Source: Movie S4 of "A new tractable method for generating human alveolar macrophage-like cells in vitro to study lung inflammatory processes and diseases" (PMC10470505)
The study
The authors culture human blood monocytes with lung surfactant and cytokines, compare the resulting cells with human alveolar macrophages and ordinary monocyte-derived macrophages, and test how each responds to Mycobacterium tuberculosis and SARS-CoV-2.

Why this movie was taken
It is one of four matching movies, one per cell type; this one shows Vero E6, a monkey kidney cell line widely used to grow the virus, included for comparison with the macrophages. Cells were infected with a replication-competent recombinant SARS-CoV-2 carrying mCherry and nanoluciferase reporters (multiplicity of infection 1 or 10; which one is not stated for this movie). Grey is the transmitted-light view of the cells; red is mCherry, the viral reporter. Single panel, Cytation 5 live imaging. The printed clock runs from 0:00:00 to 84:00:02 (hours:minutes:seconds); the paper gives the period as 0/4-84 h post-infection, so the exact zero is unclear. Frame interval not stated. The scale bar label is tiny, probably 200 µm.

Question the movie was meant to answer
How does the viral mCherry signal in Vero E6 cells behave over time after infection, and in which cells?

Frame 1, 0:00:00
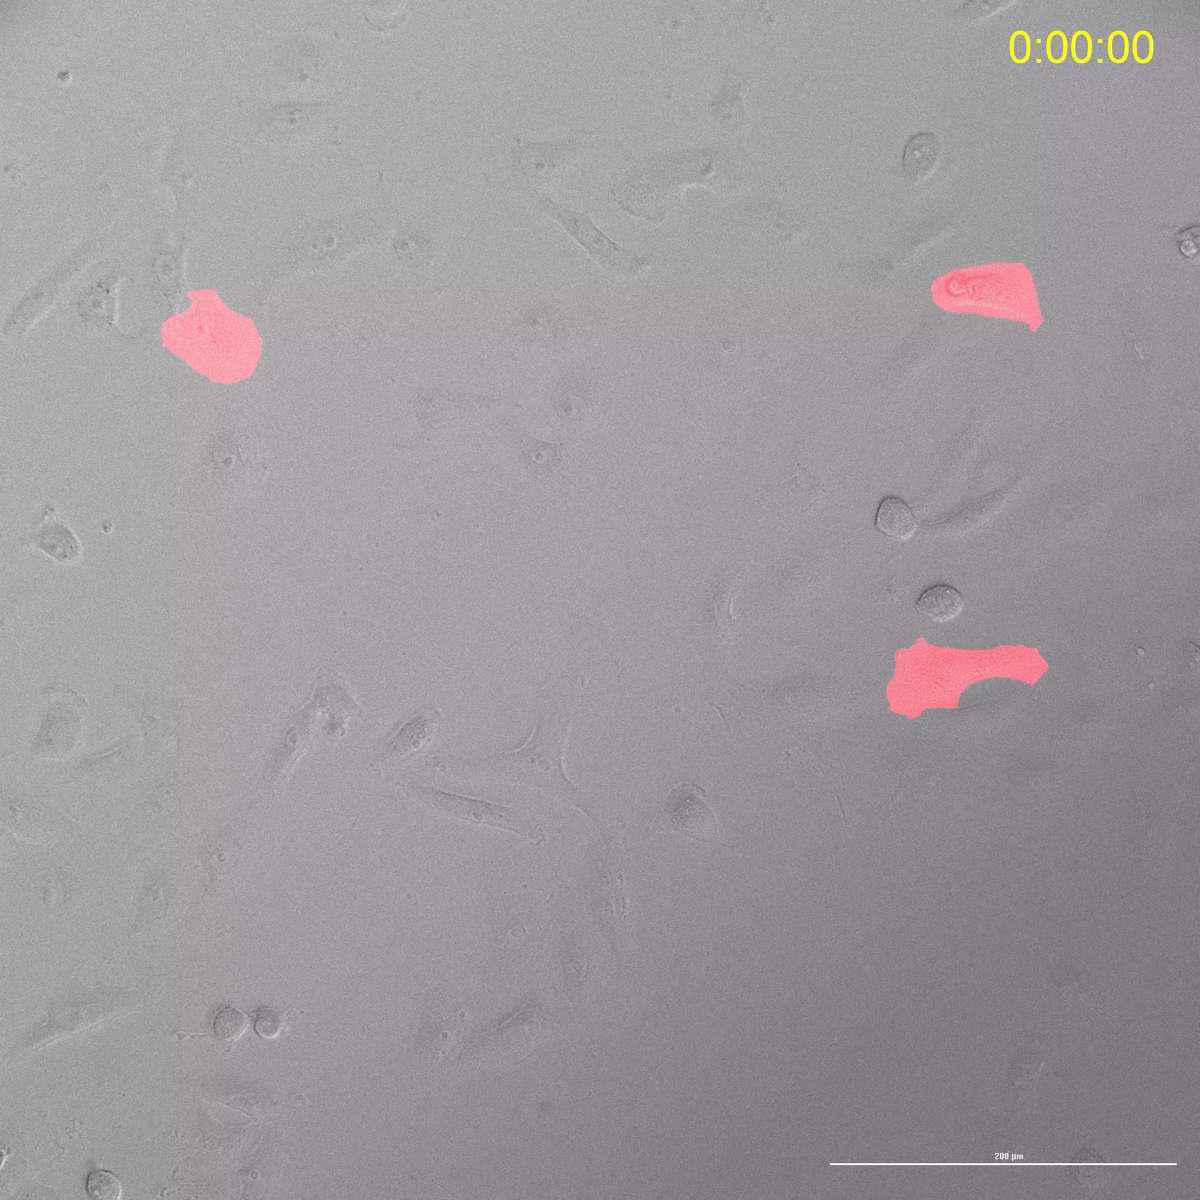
Vero E6 cells are kidney epithelial cells that SARS-CoV-2 infects readily. From other work, they carry abundant ACE2 but lack TMPRSS2 (PMC9230092), so the virus enters mainly through endosomes where cathepsins activate spike. They have lost their type I interferon genes (PMC4263300), which weakens protection of neighbours, although they can still secrete interferon lambda against some viruses (PMC2887373). Incoming RNA is translated into a replicase, which copies the genome and makes subgenomic mRNAs. This virus's mCherry must be newly made in the host cell, so it reports viral gene expression rather than particle binding. The movie asks which cells switch it on, whether it spreads, and whether those cells survive.

Now the culture is sparse: most cells lie flat and spread or elongated with wide gaps between them, while a few are rounded, including an adjoining pair that may have just divided. Three well-separated cells already express mCherry throughout their bodies, as expected for a soluble protein, and they remain spread and attached. Viral translation and mCherry maturation take hours, so clock zero probably falls some hours after virus was added. Their scatter suits independent first infections. Unlabelled cells may be uninfected or still below the display floor; the labelled bodies sit flat at the display ceiling, so brightness cannot be read as viral load.

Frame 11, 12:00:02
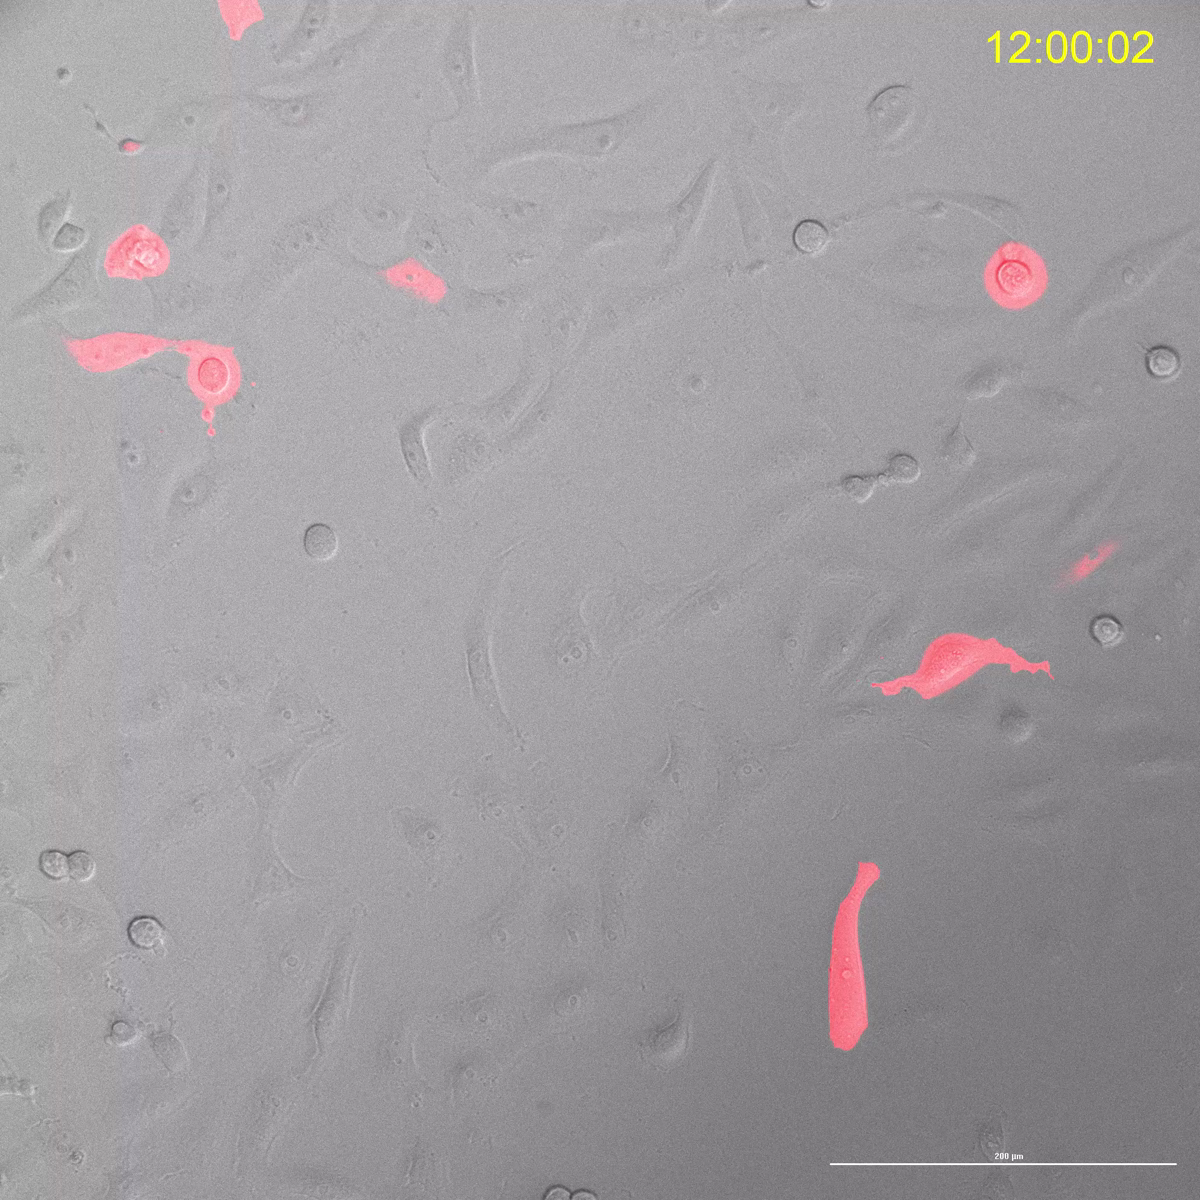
Infection is still confined to a minority of Vero cells, but viral gene expression has reached more of them: nine cell bodies now carry mCherry, up from three, along with a small labelled remnant. In other work released SARS-CoV-2 progeny surround infected Vero E6 cells by about 10 hours (PMC7654748), so these could be second-round infections or slow first ones; their scatter does not separate the two.

Cells at or near the original sites have lost their broad spread shape. One has drawn into a hump with ragged retraction tails, one has rounded up, and one is rounded with small mCherry-filled blebs, consistent with early cytopathic effect as adhesions and cytoskeleton fail. Retained mCherry argues against gross membrane rupture. A long labelled cell elsewhere remains attached, so shape change is not uniform.

The unlabelled population is still expanding: flat cells cover much more of the substrate than at the start, and several rounded pairs, one joined by a thin bridge, suggest division. Two labelled cells are dim and soft-edged, probably because their reporter is only just entering the displayed range.

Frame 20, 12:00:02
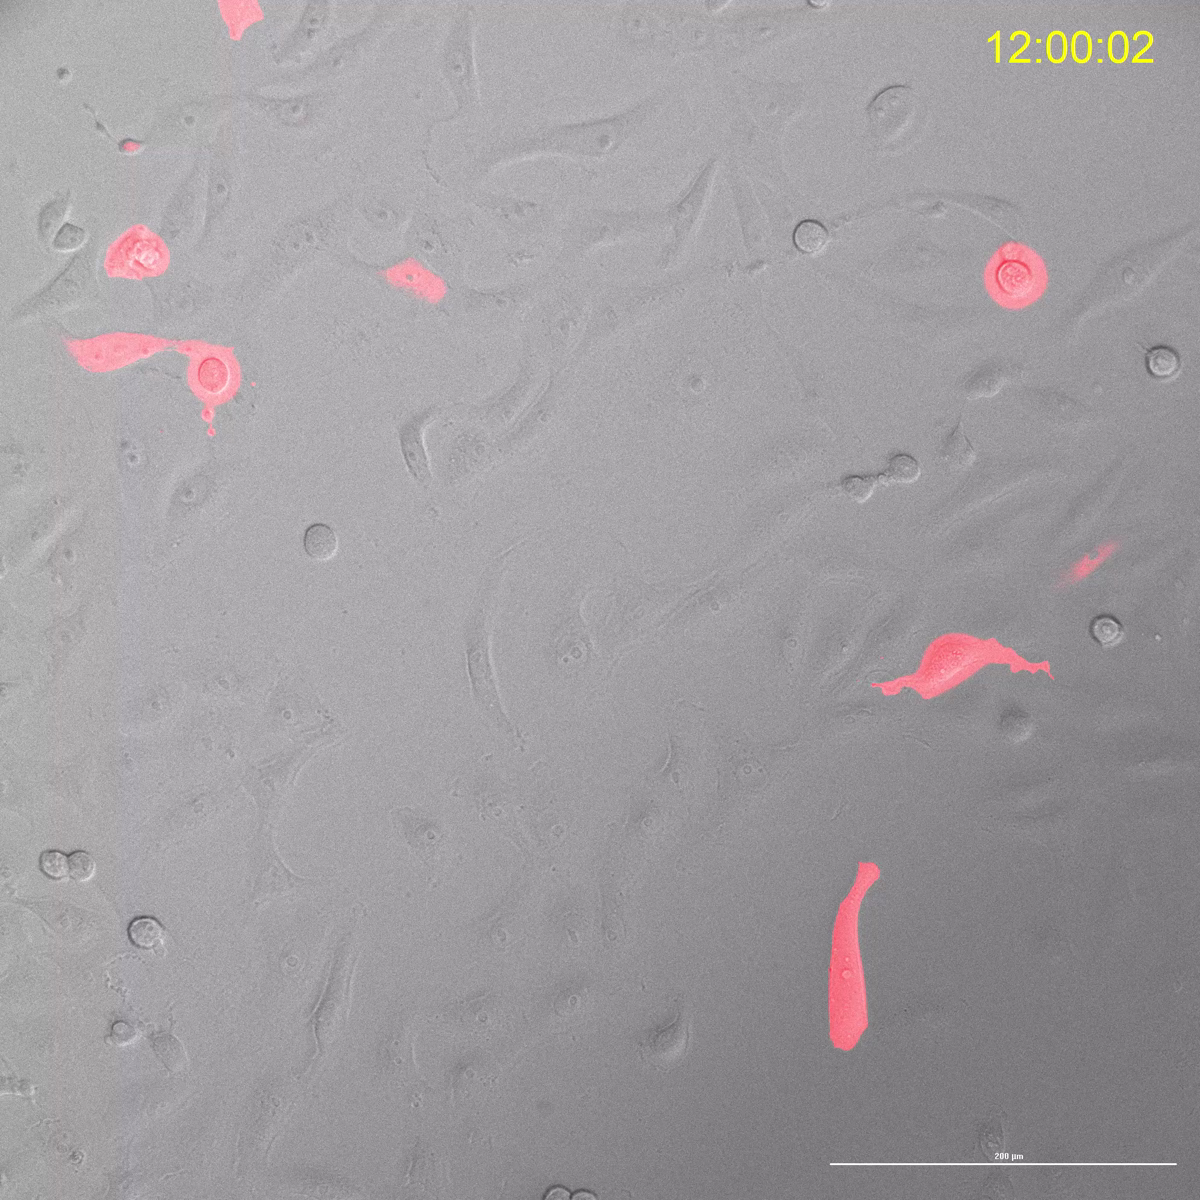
The system has not advanced here: both frames carry the same clock reading, and every labelled and unlabelled cell matches in position, shape and mCherry. This is one time point shown twice, so it says nothing about whether infection paused, the drawn-up cells are stable, or the bridged pair is still separating.

Two of the nine labelled bodies, one elongated and one rounded with blebs, meet through a narrow labelled neck. They could be touching infected neighbours, sisters of a recent division, or cells starting to fuse through spike at their surfaces, as reported in other work; a still view cannot separate these. The small labelled remnant nearby is probably a retracted or dying piece of an infected cell. One of the dim cells lies where unlabelled neighbours are also blurred, so its soft edge may partly reflect focus and is weak evidence for early viral expression.

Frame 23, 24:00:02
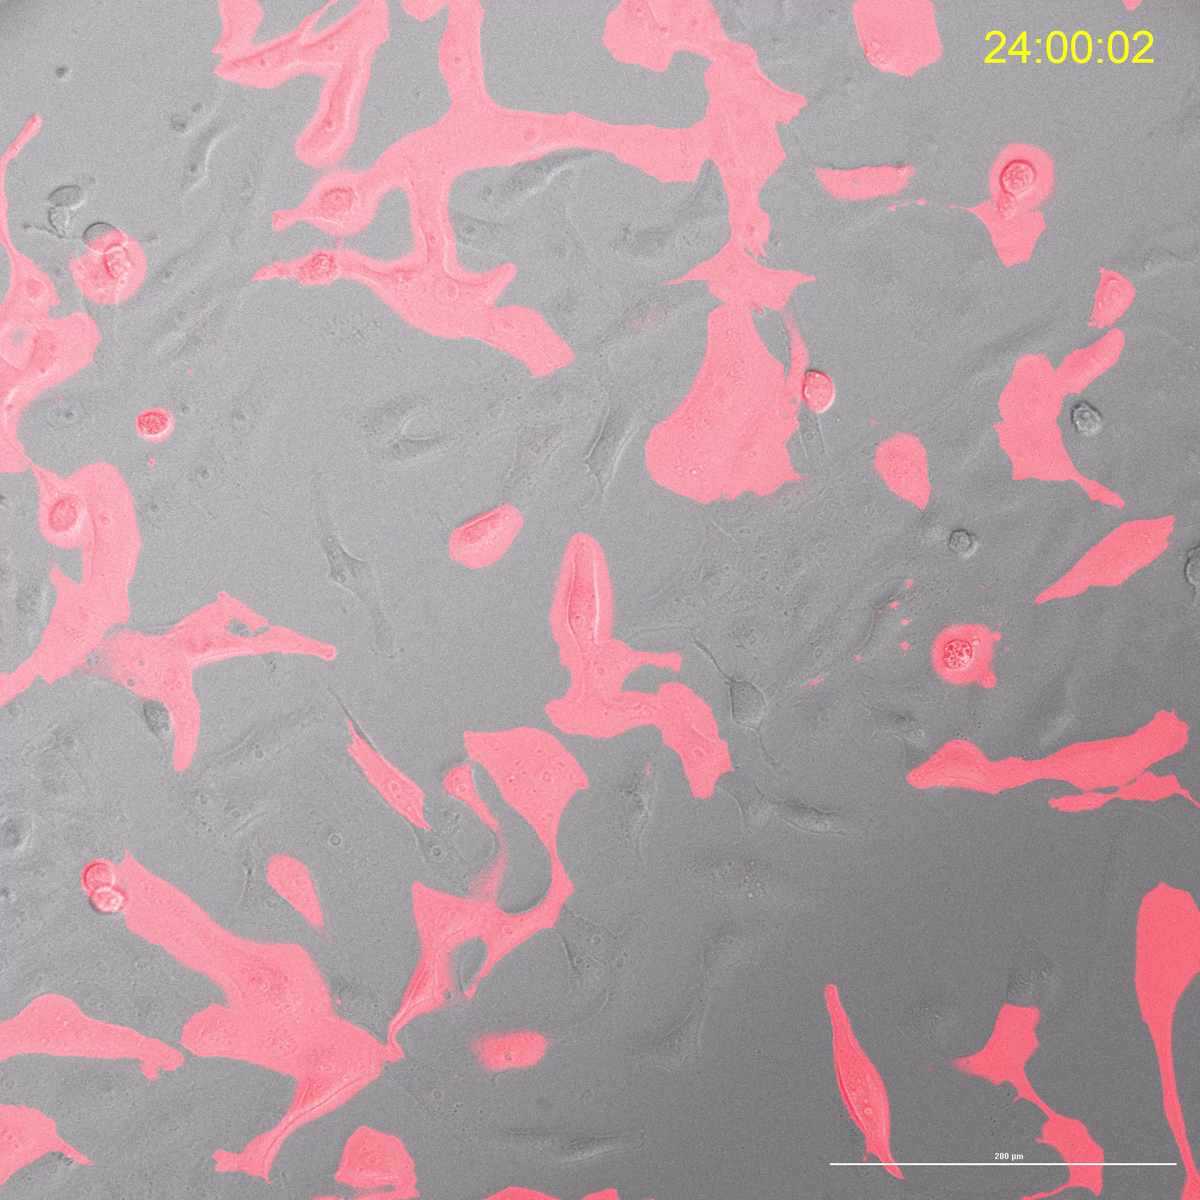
Viral gene expression has swept through much of the Vero culture in 12 hours: mCherry has gone from about nine cell bodies to several dozen. This jump fits progeny from the first infected cells entering new hosts, with late expression from initial infections possibly contributing. Labelled patches occur throughout the field, including far from the first sites, so virus probably travels through the medium as well as between neighbours. Unlabelled cells lying against labelled ones show that contact has not yet guaranteed detectable infection.

Most labelled cells remain spread and attached, so reporter expression precedes visible collapse. Near the former hump-shaped cell's site, a rounded, granular cell with blebs and scattered mCherry fragments is probably that same cell further along in cytopathic change, though the gap prevents tracking it.

Some labelled bodies form branched sheets without obvious seams, making spike-driven fusion possible. However, Vero E6 has little TMPRSS2, which promotes such fusion, and a saturated signal could hide borders between touching cells.

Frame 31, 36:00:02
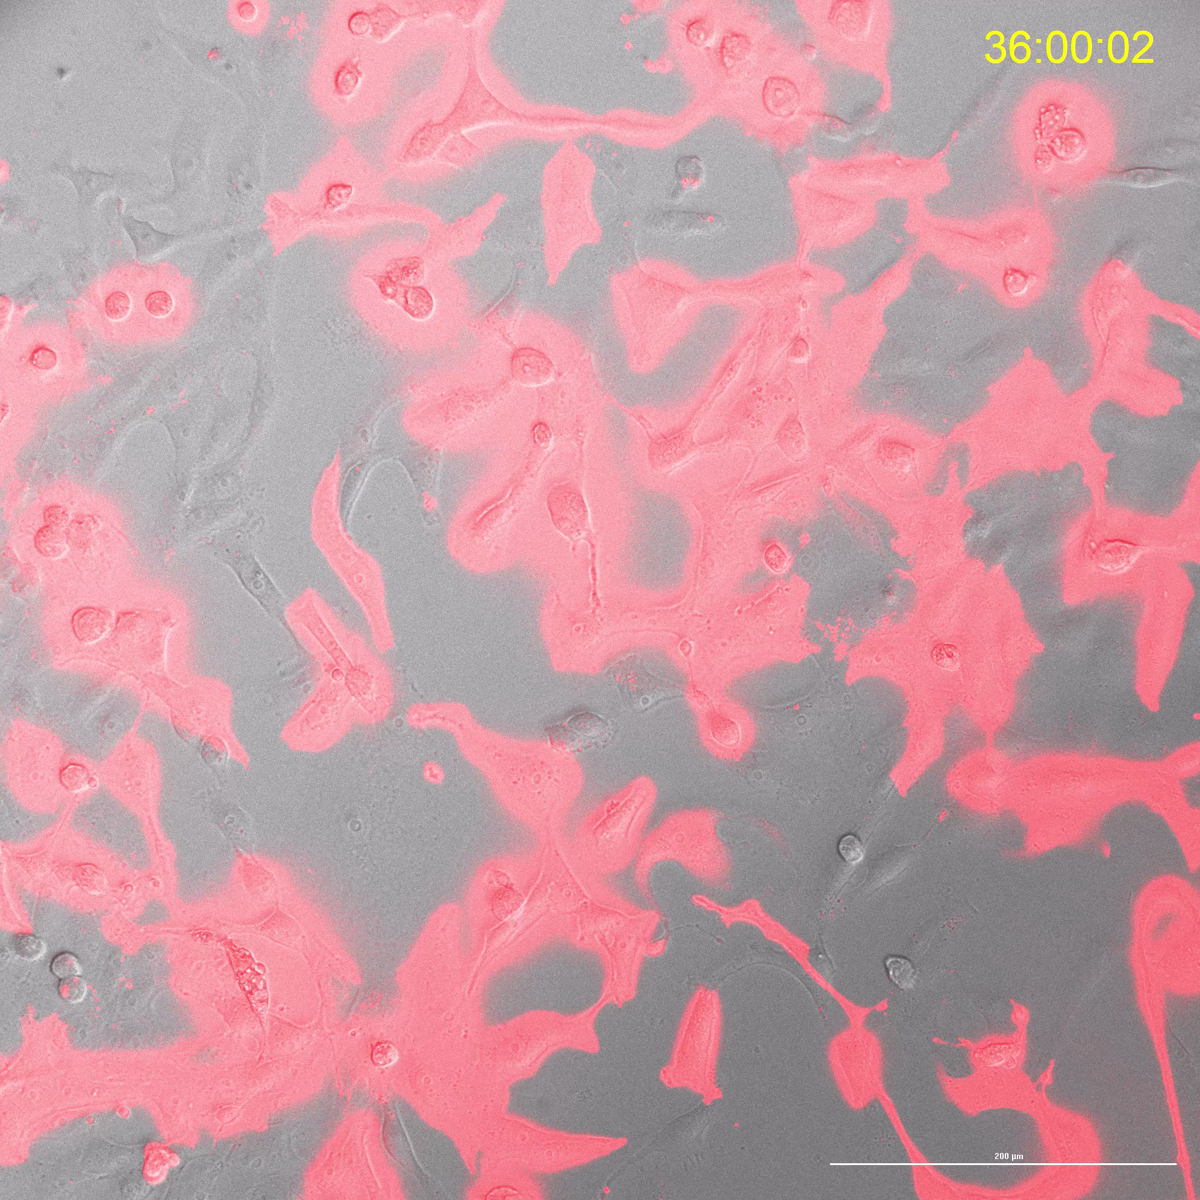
Infection has moved from scattered patches to most of the Vero culture, with mCherry now reaching into formerly unlabelled central areas and marking roughly half the field. Another round of released virus infecting neighbours probably drives this, though late reporter expression could contribute. Glow around thick, rounded cells exaggerates the infected area.

Cytopathic change is also spreading: many more labelled cells have drawn into compact, granular bodies, some trailing thin retraction fibres or clustered with bleb-like globules, while others stay spread. Viral takeover of membranes and protein synthesis probably undermines adhesion and leads toward death. The rounded, granular cell near the middle right at 24 hours may persist as the small granular body now lying within a labelled sheet, but the gap prevents certainty.

Cell outlines are visible inside several labelled sheets, weakening the case for widespread fusion. A few granular or rounded cells lack clear mCherry; they may be uninfected, newly infected, or dying cells that have leaked reporter.

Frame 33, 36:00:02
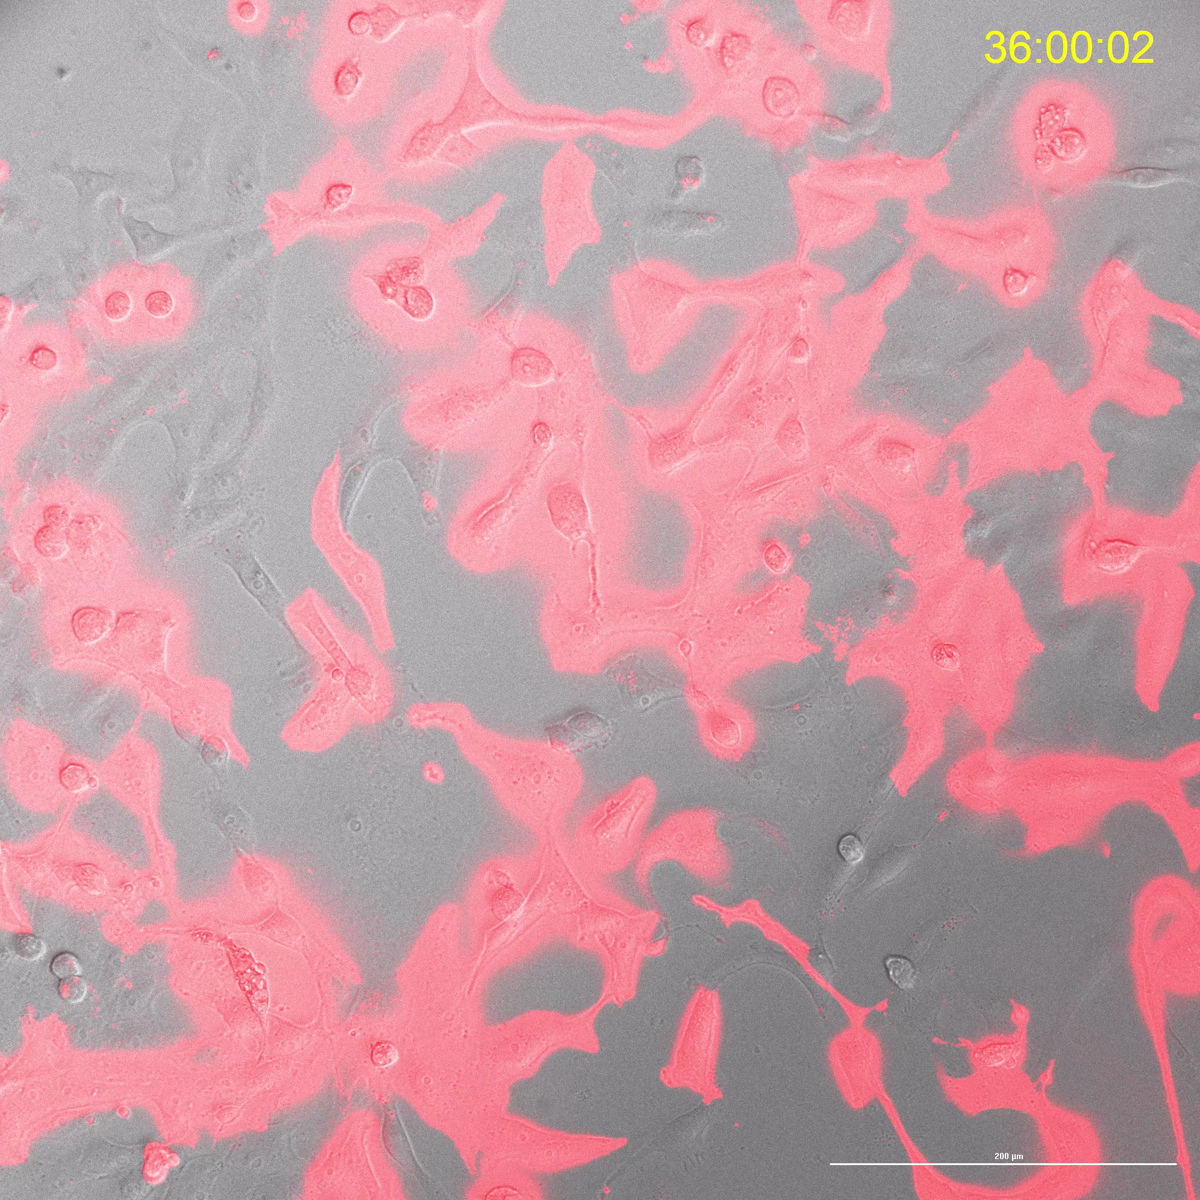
The culture shows no progression here. The clock still reads 36:00:02, and the Vero cells, their retraction fibres and their mCherry all match, so this is one time point repeated. It cannot show that viral spread has paused, that the rounded cells are stable, or that the unlabelled cells resist infection.

A second look does show that cells in very different states coexist. Faint, flat, unlabelled cells still lie beside labelled ones, mainly toward the upper left, so potential hosts probably remain. A cluster of small mCherry-bearing fragments sits in the gap between two spread, labelled groups, with finer specks elsewhere between cells. These are probably membrane-bound pieces left by retracting or dying infected cells, since freely released soluble mCherry should disperse into the medium. They report cell debris rather than individual virions, which are too small to resolve at this scale.

